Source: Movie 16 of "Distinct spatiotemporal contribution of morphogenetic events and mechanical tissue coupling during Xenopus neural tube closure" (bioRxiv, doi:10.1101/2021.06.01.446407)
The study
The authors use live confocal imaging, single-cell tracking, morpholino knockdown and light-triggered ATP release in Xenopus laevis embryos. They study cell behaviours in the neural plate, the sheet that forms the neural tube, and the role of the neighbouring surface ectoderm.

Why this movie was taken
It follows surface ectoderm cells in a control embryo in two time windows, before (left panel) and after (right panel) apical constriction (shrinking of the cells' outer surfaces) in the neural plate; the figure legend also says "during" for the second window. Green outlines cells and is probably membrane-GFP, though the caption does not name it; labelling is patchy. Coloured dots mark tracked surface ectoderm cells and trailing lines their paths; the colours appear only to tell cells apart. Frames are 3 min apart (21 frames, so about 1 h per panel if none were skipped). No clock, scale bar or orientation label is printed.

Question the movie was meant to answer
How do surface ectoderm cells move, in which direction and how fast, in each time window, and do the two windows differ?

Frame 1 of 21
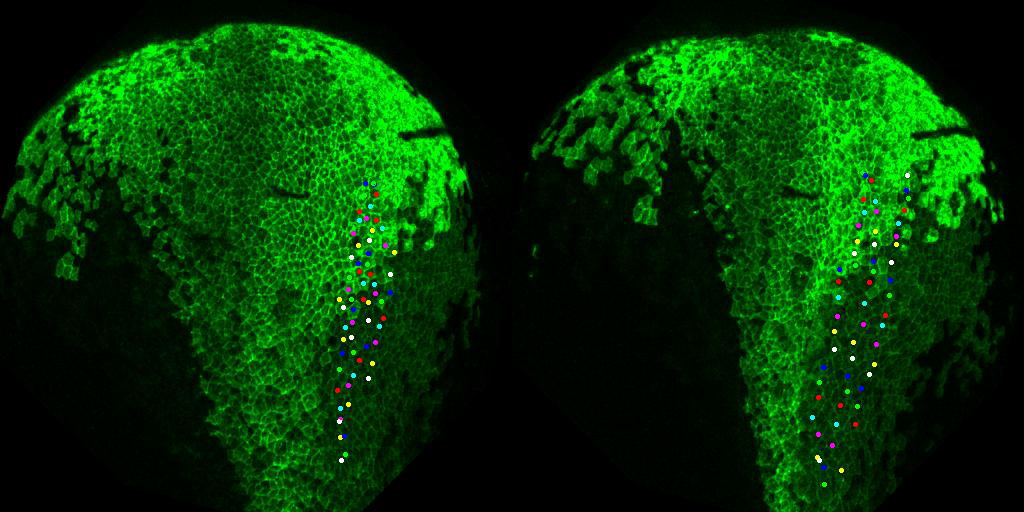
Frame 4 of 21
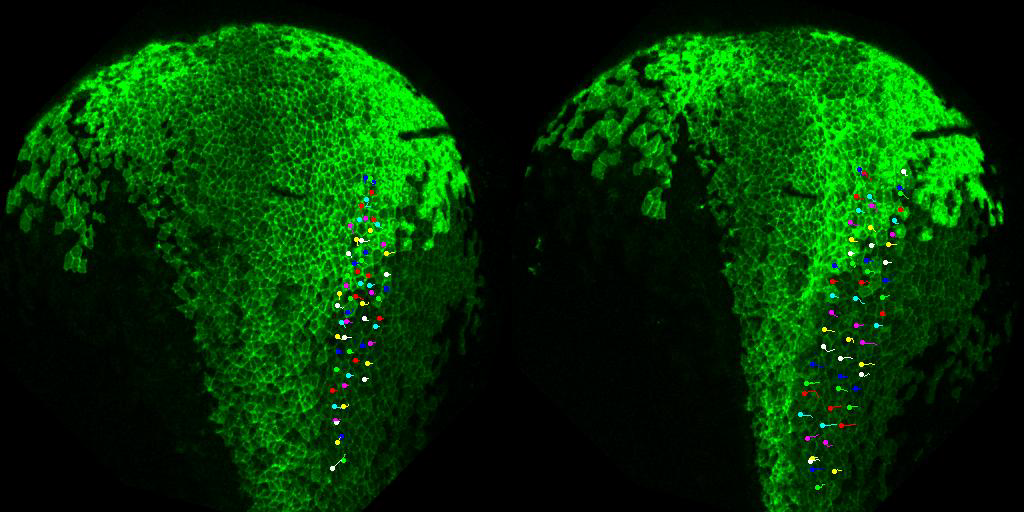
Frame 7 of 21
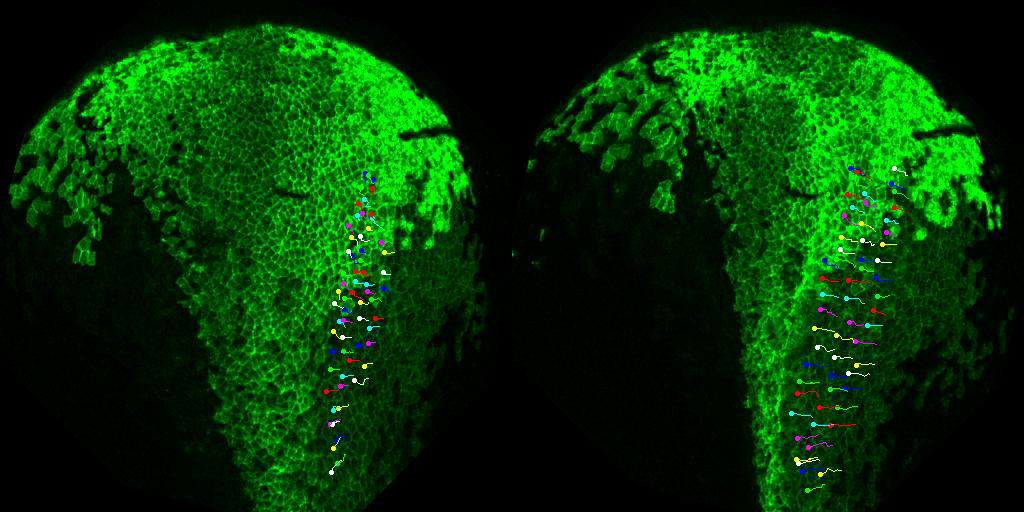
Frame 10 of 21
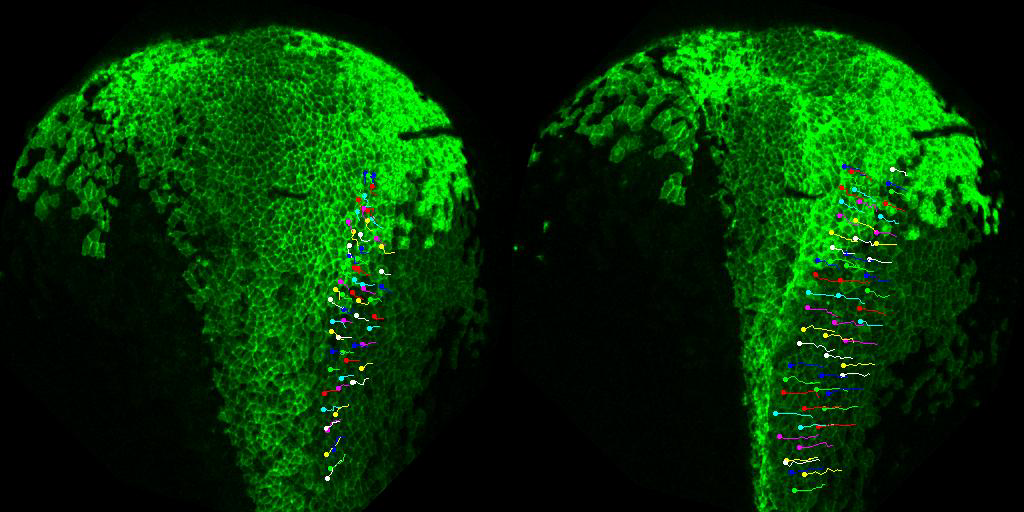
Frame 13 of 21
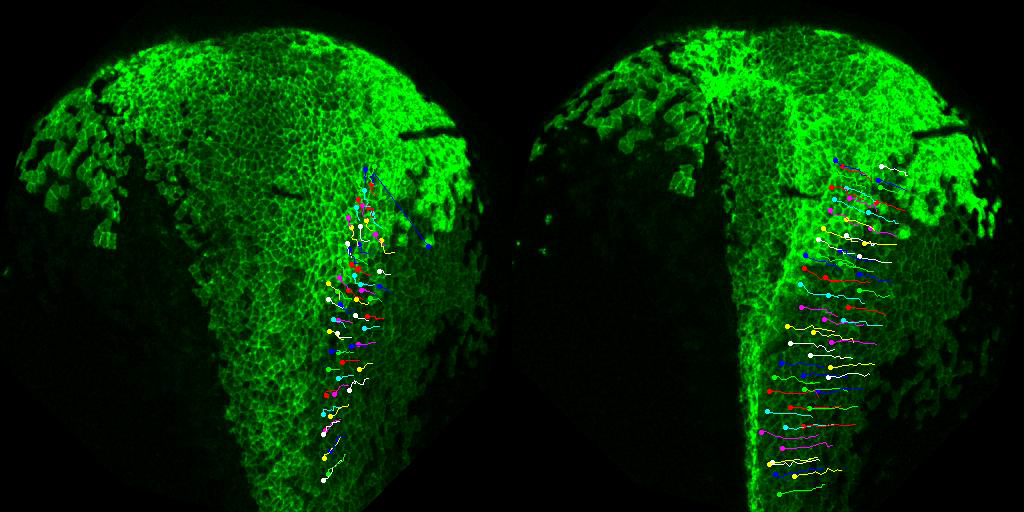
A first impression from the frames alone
A sharp bright margin line extends headward as the plate narrows. Seen: the bright, crowded margin is clearest at trunk level in frame 1. From about frames 10-13 it sharpens along the head plate, and by frames 16-21 it is nearly continuous from the trunk to the anterior corner. Cells just lateral to it keep more open outlines than the packed cells at and medial to it. Inference: a fold crest, a row of strongly constricted cells or a supracellular contractile cable could be forming progressively from trunk to head. A cable would be a third force source besides constriction across the whole plate and ectodermal pushing.

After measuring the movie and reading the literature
Neural plate collapses to a line, tail first
In this one embryo, the bright line that appears to run from trunk towards head is, in the trunk, the shrinking neural plate squeezed into a narrow strip, as the authors' own figures already show; whether a contractile cable also exists at the head margin cannot be tested with this label.

What cannot be tested comes first: this movie has one membrane label, one usable margin and no depth, so a contractile cable can be neither shown nor excluded.

As the frog neural plate closes, its cells shrink their outer surfaces and the sheet folds, drawing the ectoderm to the midline. The first reader saw a bright margin line spreading from trunk to head.

The line is real over most of its length in this embryo. Against windows in the ectoderm of the same frame, every row passes at y410-490 by frame 11 and at y330-490 by frame 16; by frame 21 it is 0.92 at y290-330 and 0.50-0.72 up to y170. The advance is not orderly: y250-290 is complete at frame 16 while the band behind it is at 0.25. At y90-170 no row passes in 7 sampled frames, so the line does not reach the anterior corner; the edge there is mostly a labelling step present from frame 1.

In the trunk the line is the plate itself. The labelled strip shrinks to 5-7 pixels in 4 of 4 trunk bands, and its summed signal falls in 6 of 6 bands, as expected if constricted tissue folds out of view. Some results fit less well: one band had high contrast while 38-52 pixels wide, and mean signal at y250-290 rose throughout. At y170-300 a true margin line lies beside an open plate. A fold crest is likeliest there, but a row of more constricted cells remains possible.

Movie 7, 1 of 5 movies opened, repeats the trunk-then-head order by eye. A Shroom3 morphant forms no continuous line, though its plate also stays wider. The actin-labelled Movie 11 shows several constricted rows. Actin relative to Prickle2 at its border is slightly high in late frames (0.93 and 1.09, against 0.87-0.89 and 0.96-1.03 in the plate), with a similar small excess at another position at frame 490; I do not count this as a cable.

The source paper already plots the sequence: Suppl. Fig. 1A, apparently this embryo, and Fig. 4A,B. Its text says the posterior folds fuse first, probably because the spinal plate is narrower. Cables along open folds are established in mouse by myosin and laser recoil.

I judge crowding and folding about 80% likely overall and an independent cable about 6%. Myosin imaging with z-stacks at the rear head margin would decide.

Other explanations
1) Supracellular actomyosin cable at the plate edge as an extra force source, about 0.06. Needed tests (myosin imaging, recoil along versus across the line) cannot be run here. For: a linear border at y170-300 beside an open plate. Partial actin test in Movie 11, 1 caudal embryo, utrophin/Prickle2 with equal windows: at frame 517 border 0.93 (picked on Prickle2) or 1.09 (picked on utrophin), plate 0.87-0.89 and 0.96-1.03; frame 505 border 0.81 and 1.01, plate 0.78-0.86 and 0.92-0.94; at frame 490 a line 60 px further lateral gives 0.91 and 1.12, plate 0.81-0.89 and 0.87-1.00. So small excesses recur and are not clearly beyond the spread; lateral windows reach 0.93-0.96 too. Unfair first version: 1.22 against 0.94.
2) A row of more constricted or elongated margin cells, about 0.25, overlapping with the best explanation. Movie 11 shows several rows, not one; the head was not segmented.
3) Label mosaicism or display only: about 0.1 as the whole cause, likely dominant at y90-170. It does not account for the roughly sevenfold rise in trunk line strength.
4) Track overlay: rejected. Coloured track pixels were masked; pure-green ones were not, but run across the line.

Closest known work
Nearest opened: PMC9340557 (by keyword), the published version of this study; same two-stage closure, no border cable in the passages returned. PMC8126771 (by keyword): mouse hindbrain neuropore; surface-ectoderm purse strings along open folds with myosin and laser recoil; same idea as the cable reading, but a different species and evidence this movie lacks. PMC9010020 (by keyword): Xenopus tropicalis tissue-wide cell shape, actin and N-cadherin; border cable not found in passages returned. PMC12448316 (by keyword): Mrtfa and Xenopus apical constriction; none in passages returned. Abstracts only: PMC6554357, PMC13754217, PMC13680966. Left as new: nothing shown; only the untested possibility of a frog head-margin cable.

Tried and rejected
Short-range ridge contrast did not separate the head margin from ectoderm control ridges; a longer oriented filter detected the clear trunk line and was used instead. Anterior edge steepness gave no consistent trend: up at y90-130 (0.27 to 0.40), flat at y130-170, down at y205-240. First actin test (1.22 against 0.94) used a wider window for the border than for its controls and was replaced. The claim that the line appears only at strip widths of 15 px or less was dropped: two bands contradict it. The pre-constriction panel was compared by label profile only, not by the line filter.

